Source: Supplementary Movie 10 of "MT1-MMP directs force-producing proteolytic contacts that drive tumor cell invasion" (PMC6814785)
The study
The authors examine invadopodia, actin-based, matrix-degrading contacts that human MDA-MB-231 breast cancer cells form with fibrillar type I collagen. They study how these contacts are built, how they change over time and how they interact mechanically with the fibers.

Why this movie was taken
Most of the study's live imaging uses cells on a thin collagen layer; this movie shows a cell embedded in a 3D collagen gel, without protease inhibitor (a separate movie shows inhibitor-treated cells). The cell stably expresses Tks5-GFP (green), an invadopodial scaffold protein. Collagen is fluorescently labeled (magenta). The medium contained HGF. Left panel: merge of both channels; right panel: Tks5-GFP alone. The asterisk marks the nucleus position, based on absence of GFP signal; arrowheads in some frames point to Tks5-GFP signal. Spinning-disk confocal z-stacks were taken every 10 min; the printed clock (h:min) runs from 00:00 to 04:00. Scale bar 10 µm.

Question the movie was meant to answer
Where does Tks5-GFP signal appear in a cell surrounded by collagen, and how do it, the cell and the nearby fibers change over time?

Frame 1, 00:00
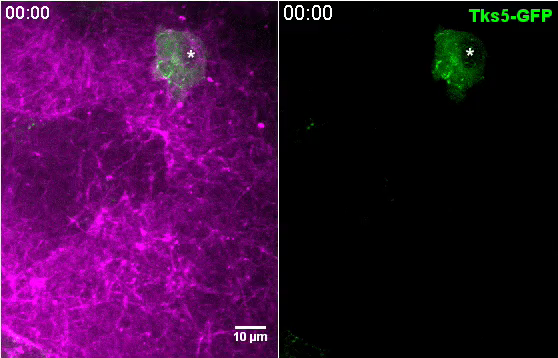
The system is an invasive breast cancer cell enclosed by a meshwork of type I collagen, which it must squeeze through, pull aside or cut. From other work, Tks5 docks on membrane phosphoinositides through its PX domain and, downstream of Src, brings together the N-WASP/Arp2/3 actin machinery at sites where the collagenase MT1-MMP accumulates. On thin collagen layers these invadopodia form along the fibers, as elongated or curved structures. HGF, through its receptor Met, favors protrusion and invasion. With proteases left active, the movie asks where Tks5 assembles when collagen is on all sides, and whether fibers move or disappear there.

At the start the cell is compact, about 17 by 24 µm, with only a short, blunt protrusion. Its nucleus sits off-center, and much of the Tks5 is diffuse in the cytoplasm. Brighter spots and short curved segments already concentrate on the side away from the nucleus, near the cell edge; these are probably early collagen contacts, though a single image cannot show that they degrade anything. The gel is uneven, with a dense fiber strand and a sparser region beyond the protrusion. A few isolated Tks5 spots lie far from the cell, perhaps parts of neighboring cells.

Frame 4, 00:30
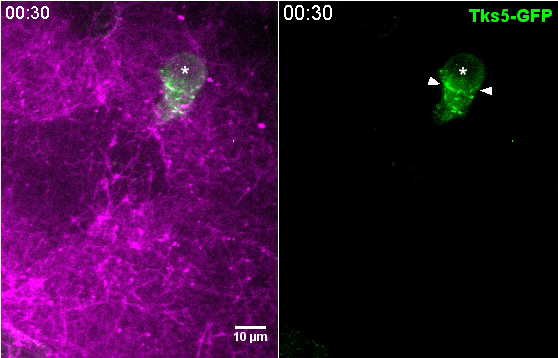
The cell has polarized and begun to move, front first with the nucleus behind, and Tks5 has gathered into a band where the nucleus would have to pass. Most of the advance came in the first 10 minutes; the front and nucleus then slipped back slightly before advancing again. Over the interval the nucleus moved about 6 µm, and the rear lost its angular outline and rounded up around it.

A curved Tks5 line just ahead of the nucleus, between the arrowheads, appears by 00:10 and then stays within about 0.5 µm of the same place in the gel while the cell shifts around it. This fits a contact held by collagen. The cell is narrower in front of it, suggesting that collagen confines the cell there. The line probably marks invadopodia assembled along constricting fibers, although membrane folding could contribute. Shorter Tks5 segments occupy the protrusion, some overlapping collagen.

Fibers ahead have rearranged, and the strand nearest the front looks thinner. Traction is possible, but the surrounding gel shows no consistent shift toward the cell, and focal depth could contribute. No degradation is evident yet.

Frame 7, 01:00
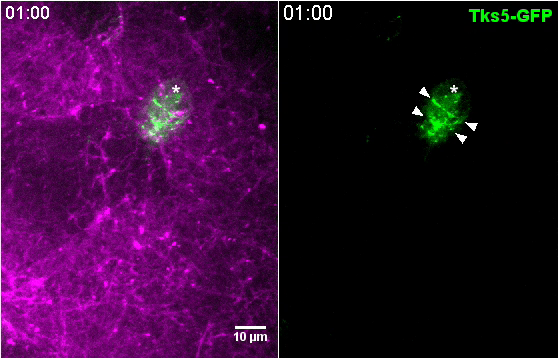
The cell is now hauling its whole body forward: front, nucleus and rear all move about 6–8 µm, so the nucleus keeps pace with the front. Tks5 is rebuilt in front of it throughout. By 00:40 the line ahead of the nucleus has become a longer oblique curve, and by 00:50 a thick, bright arc. By 01:00 that arc has given way to two roughly parallel lines between paired arrowheads, plus a bright cluster nearer the front. These contacts therefore reorganize within about 10 minutes, through turnover, bending of the underlying fibers or both.

The narrowing behind the protrusion has largely disappeared, leaving the cell oval. The constriction may have been widened by proteolysis, pushed open or simply passed; these frames cannot separate those possibilities. Collagen overlaps Tks5 near the front, and strands ahead run into it while the gel beside the cell looks more open. Pulling is possible, but the gel around the front shows no consistent shift toward the cell. Fiber cutting is not directly visible.

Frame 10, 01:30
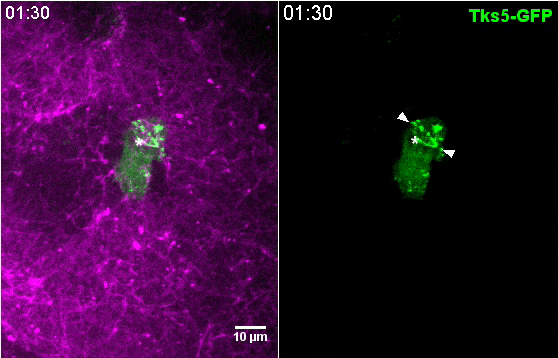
The cell threads its nucleus through a ring of Tks5 contacts on constricting collagen. The two Tks5 lines of 01:00 persist at 01:10 as the nucleus closes in. By 01:20 they have been remodeled into thick clusters, and a Tks5-poor protrusion about 6 µm wide has slipped past them. By 01:30 that protrusion has swelled to about 12 µm across, and the marked nucleus has jumped roughly 14 µm, to between the arrowheads. Optical sections of this same time point (Supplementary Movie 9) show a collagen-lined Tks5 ring around the cell, with the dark nuclear space on both sides of it. The nucleus is therefore in mid-passage, and its rear part still bulges behind the ring.

The main Tks5 clusters move less than 1 µm relative to the gel while the cell slides past, so the former front band now lies at the rear. Together with the collagen lining, this favors anchored contacts over simple membrane folds. The new front carries only small Tks5 spots. The sections show it largely inside a collagen-free cavity, where the gel already looked sparse, so it probably meets few fibers on which contacts could form.

The sudden advance after a slow approach suggests that resistance gave way, probably through fiber cleavage plus contractile squeezing. Fiber displacement or nuclear deformation could also explain it, and no cut fiber is resolved.

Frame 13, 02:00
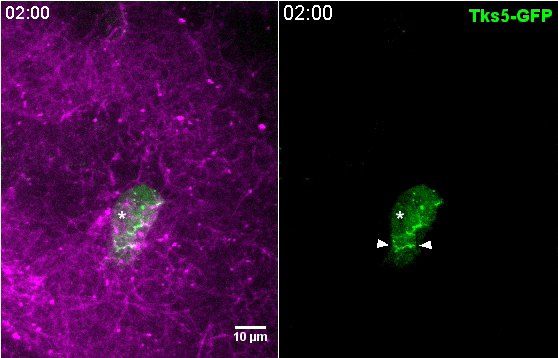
The cell is repeating its passage cycle: it clears one set of Tks5 contacts, crosses a sparse stretch of gel with few of them, then builds another set ahead of the nucleus on re-entering denser collagen. The thick rear clusters largely vanish by 01:40, even where the cell still covers their former site, so they probably disassembled once resistance was relieved rather than simply being left behind. At 01:40–01:50, while the cell crosses gel with roughly a quarter less collagen signal than it meets at 02:00, Tks5 is mostly small spots and diffuse signal. This links the contacts to fiber density.

The front advances steadily, about 6–9 µm per step. The rear draws in about 5 µm by 01:40 as the cell broadens, then stalls at 01:50 as it elongates. Rear and nucleus then surge about 15 µm by 02:00, suggesting release of rear adhesions with a contractile push; in other work actomyosin contractility moves the nucleus through random collagen networks [PMC9110550]. By 02:00 Tks5 forms a transverse line across an 8 µm-wide neck and an oblique line beside the nucleus, both partly overlapping collagen. This recurrence supports assembly at confining fibers. Gel near the cell shifts roughly 0.5 µm toward it per step until 01:50, which fits pulling. Strands then trail behind through sparser gel, and degradation remains unresolved.

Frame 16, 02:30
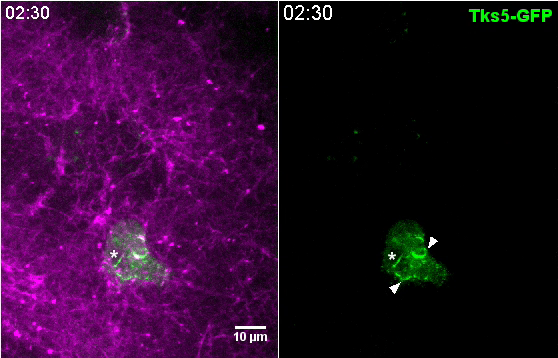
The cell stalls behind its collagen neck, then releases its rear and brings the nucleus up to the Tks5 contacts in one surge. Until 02:20 the rear stays put and draws out into a tail, the nucleus slips back about 3 µm, and the front gains little distance but fans out to roughly twice its width beyond the neck. By 02:30 the tail is gone, the rear has advanced about 11 µm and the nucleus about 16 µm, probably through adhesion release and actomyosin contraction.

Meanwhile the transverse Tks5 line breaks into shorter segments by 02:10 and thick clusters by 02:20. The brightest cluster, overlapping collagen, stays within about 2 µm of its place and becomes a curved structure as the nucleus draws level, again suggesting anchorage to fibers. New Tks5 lines lie beside the nucleus and along the front edge, and a sideways protrusion suggests that the cell is turning.

Strands behind the cell shift by about 1 µm per step both before and during tail retraction. Tension release can therefore explain only part of this; the stretched tail, or a neighboring cell whose faint Tks5 spots appear there, may also move them. Fiber cutting remains unresolved.

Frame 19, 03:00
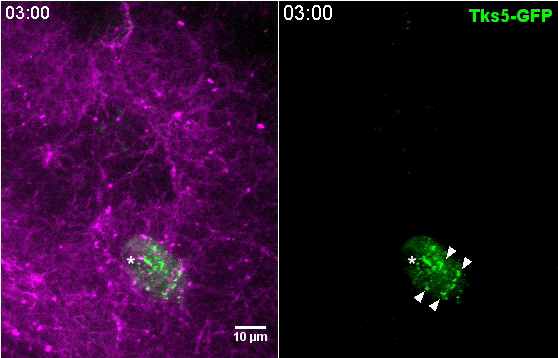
The cell completes its turn: the sideways protrusion becomes the new front, widening and advancing about 8 µm while the former leading edge becomes a flank. The nucleus barely moves at first (about 1 µm by 02:40), then advances about 3 µm per step, with the rear following. This is steady creep rather than another surge, and the cell becomes a compact oval.

Tks5 is reorganized along this new axis. The oblique line beside the nucleus disperses by 02:40. The curved, collagen-associated structure condenses into a thick bar by 02:50 and creeps 2–3 µm forward, less than the cell does, so its fiber may be yielding or the contact may be sliding along it. By 03:00 it has split into shorter pieces lying a few micrometers farther forward, and collagen overlap with bright Tks5 across the cell is weaker. The fiber was probably cut, or released and displaced; a focal shift could also contribute. Gel ahead of the cell shifts about 0.4 µm toward it by 02:40, consistent with pulling as the front extends.

A second band of short segments assembles behind the new front by 02:50 and persists, so the nucleus now faces two successive zones of Tks5 contacts. These probably include new invadopodia on fibers ahead, although little collagen is resolved at many individual spots.

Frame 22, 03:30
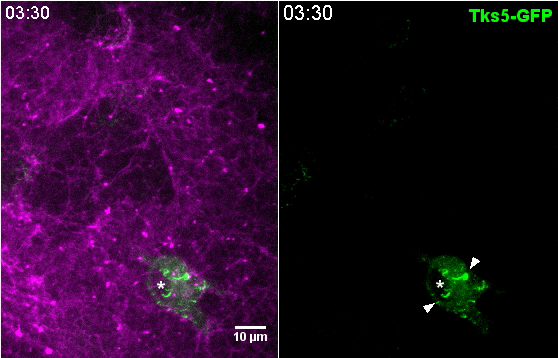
The nucleus clears the first of the two Tks5 zones and comes up against the second, which holds its place in the gel. It moves about 4–5 µm in each of the first two steps, then only 2–3 µm as it reaches the outer band, while the rear follows by roughly 10 µm. Resistance at the second zone is a likely cause of the slowing.

The inner band shifts forward and breaks up by 03:20, so those contacts were probably released, pushed along or replaced. In the outer band, a thick bar overlapping collagen and a curved segment move less than about 2 µm while the cell slides past. By 03:30 the bar has lengthened and brightened, and Tks5 curves flank the nucleus's leading side, fitting anchored invadopodia at confining fibers.

Beyond them, the front splits into two Tks5-spotted protrusions beside a collagen-poor gap, perhaps probing alternative routes. A thin trailing process remains at the rear. Fiber cutting is still unresolved.

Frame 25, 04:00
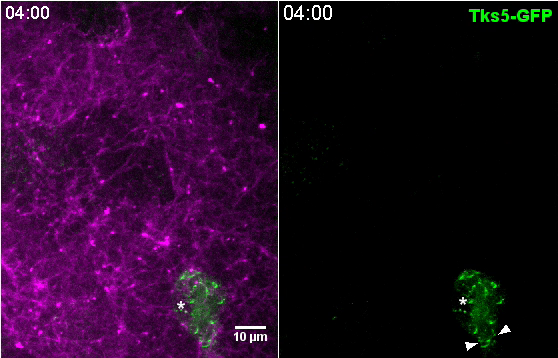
The cell gets past its second Tks5 zone and begins another set of contacts at a narrowing front, so the cycle continues to the end of the movie. The nucleus stalls until 03:40 (about 1 µm), surges about 6 µm by 03:50 as the trailing process retracts, then slows to about 3 µm. This again fits resistance giving way with rear release and contraction.

The outer Tks5 bar fragments by 03:40 and reappears as a wavy, collagen-overlapping curve by 03:50, within about 2 µm of the same place in the gel. The advancing cell leaves it at the rear, where only short pieces remain by 04:00. It probably stayed anchored to a bent or slackened fiber, then disassembled.

The forked front first fills in; then one branch prevails, advancing at least 8 µm after 03:40 to the edge of the field, with small Tks5 curves across its neck. Collagen behind the rear gathers into a brighter strand, suggesting pulling or bundling, though focus may contribute. Fiber cutting is never directly resolved, so cleavage remains an inference.

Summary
The breast cancer cell crosses an uneven collagen gel in cycles. A front extends, Tks5 contacts assemble ahead of the nucleus, the nucleus slows there, and then nucleus and rear advance as the contacts are remodeled. From other work, Tks5 organizes actin and MT1-MMP delivery, and MDA-MB-231 cells form Tks5 structures on nucleus-constricting fibrils where collagen is cleaved [PMC6015082]. These contacts therefore probably combine fiber cutting with pushing or pulling.

The cell starts compact with largely diffuse Tks5 (00:00). A Tks5 line lies ahead of the nucleus by 00:10 and becomes two parallel lines by 01:00. The front breaks past by 01:20, and at 01:30 the nucleus is halfway through a Tks5 ring. The cell then crosses sparse gel with few Tks5 contacts (01:40–01:50) and surges by 02:00. A transverse line now crosses an 8 µm neck. The rear stalls, then the nucleus surges again at 02:30. The cell turns by 03:00, meets two Tks5 zones, clears both by about 03:50–04:00, and builds small curves across a new narrow front. In all, the nucleus shifts about 80 µm from its starting point.

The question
Tks5 appears mainly as lines, curves and clusters between the nucleus and the advancing front, often across narrow parts of the cell and partly overlapping collagen (01:00, 02:00, 03:00). Optical sections at 01:30 (Supplementary Movie 9) show that a projected line can be part of a collagen-lined ring around the cell. The site is not exclusive: spots occupy protrusions, and curved segments also line the rear and flanks at 04:00. Several structures stay nearly fixed in the gel while the cell slides past (01:10–01:30, 03:10–03:50), then fragment or vanish; one creeps 2–3 µm (02:30–02:50). Nearby gel shifts about 0.5 µm toward the cell in some steps (01:30–01:50, 02:30–02:40), but not consistently.

The movie answers where and when clearly for this one cell. It answers the effect on fibers only partly, because pulling, cutting, neighboring cells and focal shifts cannot be separated. In a companion 3D movie (Supplementary Movie 11, taken here as the inhibitor-treated cell), the cell stays in one pocket for 13 h, its center shifting at most about 14 µm, with Tks5 as spots at its edges and protrusion tips. This fits a need for proteolysis, but it is one cell in a different pocket.

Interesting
First, the nucleus moves by stalling and surging, and surges often coincide with tail release and Tks5 breakup (02:20–02:30, 03:40–03:50). Tks5 contacts may respond to nuclear confinement, as other work supports [PMC6015082], or simply form wherever fibers are tight. The timing is fairly secure, the cause is not. Nuclear and myosin labels, channels of defined width, and softening the nucleus by lamin A/C depletion would test this.

Second, a straight Tks5 bar fragments and reappears as a wavy curve at nearly the same place (03:30–03:50). The underlying fiber may have lost tension after cutting, or buckled under load. Confidence is low. Faster imaging with a cleaved-collagen antibody, or laser cutting of single fibers, could tell these apart.

Third, large Tks5 structures fade as the cell enters sparse gel (01:40–01:50) and return in denser gel (02:00), so fiber density may switch the contacts on and off. The sections at 01:30 also show a collagen-free cavity beside the cell that the projection largely hides. Collagen left behind the cell is about 10–20% dimmer, relative to gel it never visited, than before it arrived, but some sites dim before it comes. The cavity may predate the cell, and a degraded track stays unproven. Full z-stacks at every time, bead tracking and a cleaved-collagen label would help.

